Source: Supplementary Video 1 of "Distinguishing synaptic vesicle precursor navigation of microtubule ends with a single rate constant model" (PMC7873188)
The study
The authors film synaptic vesicle precursors in the axon of the DA9 motor neuron of living worms, turn the movies into kymographs (position against time), and compare vesicle behaviour at microtubule ends with a probabilistic model and simulations.

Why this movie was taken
It is an example of the raw recordings behind the kymographs. A young-adult hermaphrodite carrying wyIs251 (Pmig-13::GFP::RAB-3), paralysed with levamisole on an agarose pad, is filmed by spinning-disk confocal microscopy (60x). GFP::RAB-3, shown in white on black, marks synaptic vesicle precursors. Single panel; printed labels mark the cell body (lower left), synaptic boutons (upper left), the asynaptic region analysed in kymographs (upper, beneath the axon) and gut autofluorescence (left), which is not vesicle signal. The paper gives 110 ms per frame and 240 nm per camera pixel; whether this file keeps those values is not stated. No clock or scale bar is printed.

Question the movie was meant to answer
Where is GFP::RAB-3 found in the neuron, and how does the signal in the asynaptic region behave over time?

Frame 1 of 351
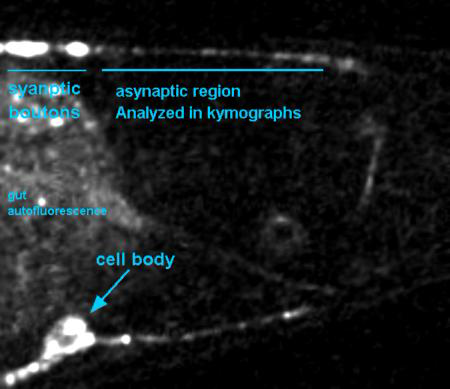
DA9 is a single motor neuron that builds synaptic vesicle precursors in its ventral cell body and ships them a long way to its synapses. Its axon runs toward the tail, crosses to the dorsal side and turns back toward the head, passing through a stretch without synapses before reaching the boutons. From other work, the kinesin-3 motor UNC-104/KIF1A carries precursors outward and dynein carries them back, along short, overlapping microtubules whose plus ends mostly point away from the cell body. A precursor that reaches a microtubule end must switch tracks, pause or detach, and the experiment probes that choice.

GFP::RAB-3, a small GTPase on the precursors' membranes, is already spread along this route. It is intense around a darker centre in the cell body, probably the nucleus, and saturates in the boutons, where vesicles accumulate. The asynaptic axon holds only faint, uneven puncta, as expected of a thoroughfare carrying few precursors at a time. The crossing appears only in pieces, probably because parts lie out of focus. The bright beads headward of the cell body lie where DA9's dendrite runs, yet intact DA9 dendrites carry almost no vesicle puncta (PMC6231761), so another mig-13-expressing neuron may contribute them. One frame cannot distinguish moving precursors from paused ones, or reveal their direction.

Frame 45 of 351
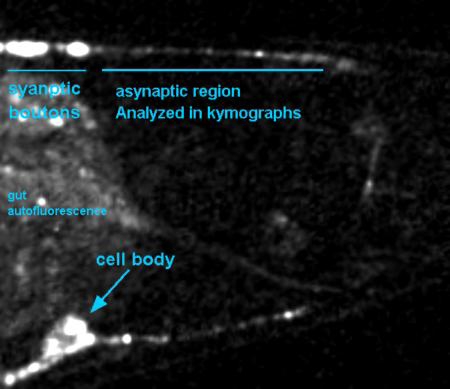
DA9 is moving precursors outward in hops and runs. The brightest GFP::RAB-3 punctum in the asynaptic axon, probably a single carrier or small cluster, enters from the crossing side, waits from about frame 12 to 21, hops to a second site and waits there from about frame 24 to 34. It then runs steadily toward the boutons through frame 45. UNC-104/KIF1A probably drives the hops and the run. Fainter puncta remain at both waiting places after it leaves, so these spots hold other cargo too. They could contain microtubule ends, but microtubules are not labelled, and dynein or a physical obstacle would look similar.

A fainter punctum about midway along the asynaptic stretch holds its place throughout. Near the boutons, another punctum moves a short way inward by about frame 16 and then holds, so cargo does not only travel outward. On the ventral axon, two bright puncta stay put while a dim carrier travels tailward between them, toward the farther one. Moving and parked precursors thus share the same axon on both sides of the crossing. The cell body and boutons show no clear net change, because this traffic is small compared with their stores and saturation would hide small gains.

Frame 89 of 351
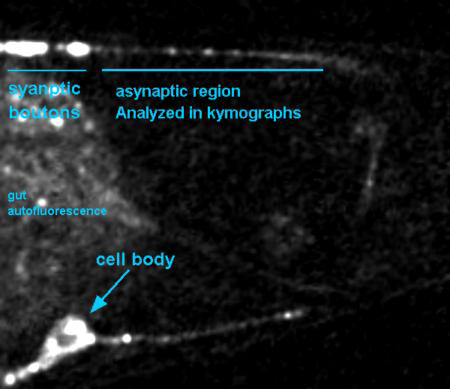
The outward-moving carrier now reaches the paused precursor midway along the asynaptic axon. Its unbroken run from about frame 34 covers roughly a third of the labelled stretch before it meets the stationary punctum near frame 67, where the two merge into one brighter spot. About seven frames later a punctum appears on the bouton side and continues at nearly the earlier pace, while another still marks the original stopping place. The simplest reading is that UNC-104/KIF1A carried the same precursor past a parked one after a short delay. But the two cannot be resolved while they overlap, so the carrier could have stopped and released the parked one, or they could have exchanged material.

A dimmer punctum appears behind the carrier by frame 85 and moves the opposite way, back to the midway site by about frame 89. This inward step fits dynein-driven cargo that the carrier had just met, or a fragment it shed. Fainter puncta also leave the proximal stretch and follow the carrier outward.

On the ventral axon, the dim carrier reaches the farther parked punctum near frame 62 and appears beyond it by about frame 66, while both parked puncta stay. A parked precursor therefore need not block the road.

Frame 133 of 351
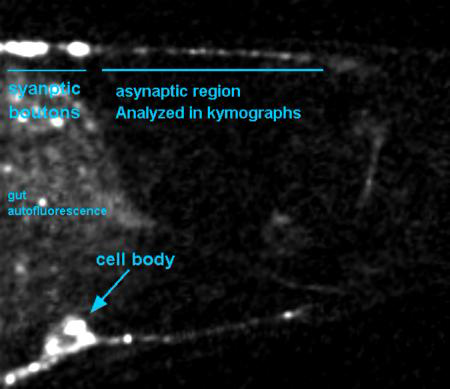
DA9's asynaptic axon carries cargo both ways in this interval. The inward GFP::RAB-3 punctum that had reached the midway site is seen beyond it from about frame 93, moves on toward the crossing and stops near frame 102, where a punctum then persists. Dynein is the likely motor. At nearly the same time a brighter punctum leaves the proximal stretch and runs outward through about frame 110, as expected of UNC-104/KIF1A-driven cargo entering from the crossing.

The leading outward carrier waits from about frame 90 to 97, hops toward the boutons by frame 103, then creeps to a halt short of them. It is paused rather than delivered.

The precursor parked midway finally leaves. It holds until about frame 118, shifts slightly outward, then jumps farther between frames 130 and 133, leaving the old site dim. A long stop followed by movement suggests a reversible pause, perhaps ended when UNC-104/KIF1A engaged another microtubule. Other puncta arrive beside it from the crossing side, so the double spot at frame 133 may mix old and new cargo.

The two ventral puncta remain parked, indicating that some pauses last much longer than others.

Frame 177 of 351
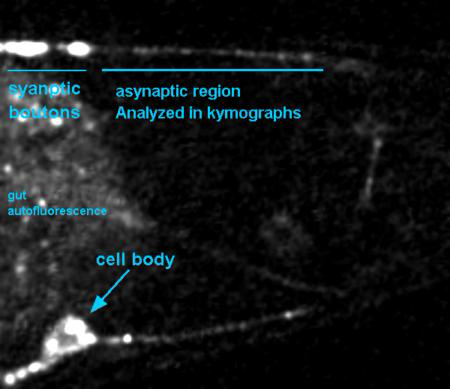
DA9's asynaptic axon keeps turning over its load, and the pair of precursors near the old midway site now parts. One GFP::RAB-3 punctum runs outward from about frame 138 and reaches the stationary cluster short of the boutons by about frame 161. The other slips inward a little, then edges outward, and leaves a faint punctum that remains at frame 177. Two precursors released from nearly the same place thus behave differently, as expected if each depends on its own motors and nearby tracks. Other puncta move outward through the proximal stretch, and a faint one appears to move inward between about frames 150 and 169, so traffic is still two-way.

The crossing shows a carrier in full view: a bright punctum enters from the ventral side near frame 143, passes the parked ventral punctum around frames 153–159 and climbs to a dorsal site by about frame 173. Another punctum already stood there from about frame 159, so the brighter spot is an arrival, not just a change in focus. UNC-104/KIF1A is the likely motor.

The farther parked ventral precursor lengthens tailward around frames 140–148 and again near 168–174. A dim carrier reaches it just before the second episode, so passing cargo is a good explanation there, while the parked precursor stays.

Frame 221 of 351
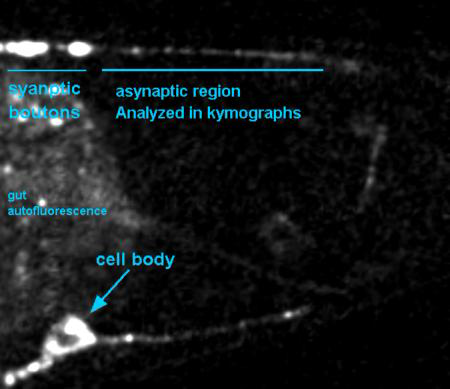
DA9's asynaptic axon now shows cargo separating at one place and leaving in both directions. A GFP::RAB-3 punctum coming from the crossing side merges near frame 187 with one held between the middle and the proximal end. One punctum then continues outward from about frame 190 and passes well beyond the middle by frame 213. A second leaves more slowly by about frame 199 and is still moving outward at frame 221, and a third stays at the site. The advance therefore does not end there: some cargo stops, perhaps where a track ends, while other cargo runs through.

Inward traffic appears too. From about frame 205 a faint punctum leaves the same site toward the crossing and travels steadily through frame 219, probably with dynein. Another moves away from the boutons from about frame 210, while a paused punctum nearby shifts outward; the two meet in a brighter spot by frame 221. So the puncta near the boutons include returning cargo as well as new arrivals.

In the crossing, the dorsal punctum fades after frame 184 and further carriers pass dorsally, beside a ventral punctum that persists. The parked precursor nearest the cell body slips slightly tailward between about frames 200 and 206, then holds, while the farther one stays put.

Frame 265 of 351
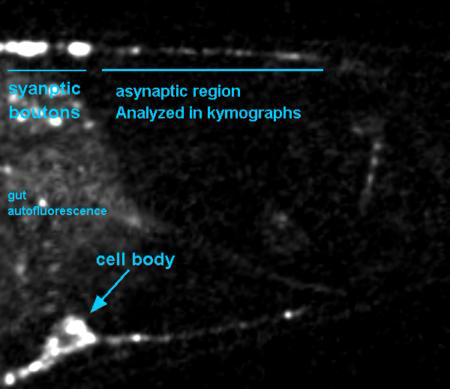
DA9's transport is now strongly two-way. From about frame 230 a GFP::RAB-3 punctum separates from the bright parked site near the boutons, waits until about frame 245, then moves inward steadily, nearing the middle of the asynaptic axon by frame 265. A second one emerges from the bouton side near frame 242 and reaches the parked site by about frame 258, so the changing brightness there reflects at least one returning precursor. Dynein probably drives both. They may be recycled or undelivered cargo; the label cannot tell which. Meanwhile other puncta leave the proximal stretch outward, and a bright one enters it near frame 250.

The crossing shows cargo reversing. A punctum moves ventrally from about frame 236 to 252, stops, and a punctum then travels dorsally through frame 265, with more following. If it is the same precursor, dynein gave way to UNC-104/KIF1A within a few seconds at the paper's frame rate.

The long-parked precursor nearest the cell body also moves: it holds until about frame 250, edges tailward and advances clearly by frame 265. With the slip near frame 206, this suggests that even a long pause is reversible. The farther ventral punctum stays put, so release is local rather than a response of the whole axon.

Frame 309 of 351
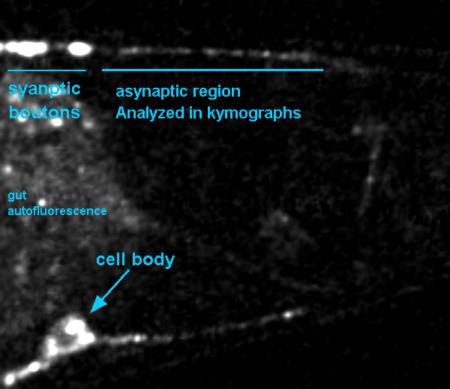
DA9 sends one precursor on a sustained inward run, the clearest return trip so far. The GFP::RAB-3 punctum that left the site near the boutons is followed from the middle of the asynaptic axon at frame 265 into the proximal part by frame 309, always away from the boutons. Such a long one-way trip, nearly as fast as the brightest outward run, points to dynein as the driver, although no motor is labelled.

Around frame 293 it meets an outward carrier coming from the crossing. They overlap in one bright spot, then separate, and an outward punctum reaches the middle by about frame 309. The simplest reading is two precursors passing each other rather than one turning back, though an exchange of material while merged cannot be excluded. Opposite traffic can therefore share this thin axon without blocking. A fainter punctum also moves inward ahead of the main one after frame 290.

The ventral precursor nearest the cell body holds its new position from about frame 270, so its earlier movement was a short hop between pauses. A new carrier leaves the cell body near frame 291 and closes on it by about frame 303, direct evidence of export. In the crossing, further carriers exit dorsally and one ventral punctum persists.

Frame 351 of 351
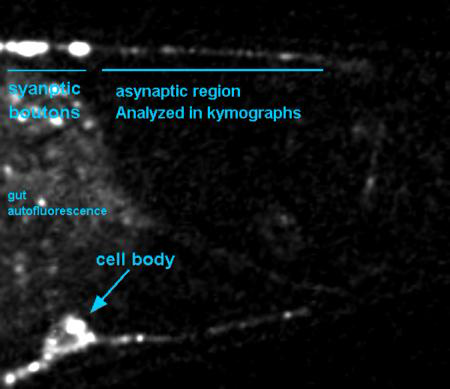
DA9's inward carrier ends its trip in a pause: its GFP::RAB-3 punctum reaches the proximal asynaptic stretch by about frame 317 and a bright spot holds there through frame 351. It has crossed more than half of the labelled stretch since frame 245. It stops almost exactly where the first outward carrier waited around frames 24–34, so this site stops cargo going either way. A cluster of microtubule ends would fit, but so would a tether or a physical obstacle.

The outward carrier it passed reaches the middle-to-distal stretch by frame 323 and largely stalls there; a spot stands farther outward by frame 344, though other puncta cross this region. Closer to the boutons, a punctum leaves a long-occupied site near frame 316 and moves toward them until about frame 330, when it fades from view. That is the nearest approach to delivery seen.

The ventral precursor nearest the cell body slips back briefly near frame 333, then settles slightly tailward of its earlier place. A separate carrier appears beyond it from about frame 319 and travels tailward to the end. The farther ventral precursor remains parked, as it has throughout. The cell body has dimmed gradually alongside the gut, as bleaching would cause, so its loss cannot be read as export, and the saturated boutons cannot show delivery.

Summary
DA9 loads synaptic vesicle precursors in its ventral cell body and sends them through the dorsoventral crossing and asynaptic axon to its dorsal boutons. From other work, UNC-104/KIF1A drives outward movement, dynein opposes it, and cargo must negotiate the ends of short microtubules. Frame numbers are used here; 351 frames would span about 39 s if 110 ms per frame applies.

The movie shows stop-and-go traffic in both directions. One bright carrier paused twice, ran outward from about frame 34, met a parked precursor near frame 67, and a punctum continued beyond it before stalling short of the boutons. The parked precursor left between frames 118 and 133. Cargo crossed the commissure dorsally (frames 143–173). Inward runs appeared at frames 83–102, 205–227 and 242–258; the longest left a site near the boutons, passed an outward carrier near frame 293 and parked in the proximal asynaptic axon from frame 317. A precursor close to the cell body slipped near frame 206 and hopped outward at about frames 250–270, while the farther ventral one never left its site.

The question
The movie answers both parts. GFP::RAB-3 fills the cell body around a darker centre and saturates the boutons, while the asynaptic axon carries faint, separate puncta. There, puncta run, pause, pass one another and travel both ways. Outward movement dominates early (frames 1–90), and inward movement is prominent later (frames 221–317), largely because of one bright carrier. Two-way GFP::RAB-3 transport is also reported in this part of wild-type DA9 (PMC8659337). Identities are uncertain where puncta merge, and speeds are not given because the file's image scale is not stated. Delivery cannot be measured in saturated boutons, and the gradual dimming of the cell body parallels the gut, as bleaching would. With microtubules unlabelled, the movie cannot show whether pauses occur at their ends.

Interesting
1. Cargo stops repeatedly at the same places. One proximal site held the first outward carrier (frames 24–34) and the last inward one (frames 317–351); another, between it and the middle, stopped an inward punctum near frame 102 and released cargo both ways after frame 187. Several sites stay occupied in every third of the movie. Preferred stopping sites are therefore fairly likely; their cause is unknown. Imaging with a labelled microtubule minus-end marker, such as PTRN-1, could test whether they match microtubule ends.

2. The farther ventral punctum and one in the crossing persist throughout while carriers pass them. Some cargo may be tethered or lack active motors. Persistence is certain, its cause is not. Photobleaching each spot would show whether it exchanges material; co-labelling UNC-104 or a second vesicle protein would test its motor and identity.

3. The two brightest GFP::RAB-3 beads headward of the cell body keep their places throughout, as synapses or parked cargo would. Intact DA9 dendrites are reported almost free of such puncta (PMC6231761), so another neuron's synapses are plausible; confidence is low. A DA9-restricted membrane marker would identify the process.

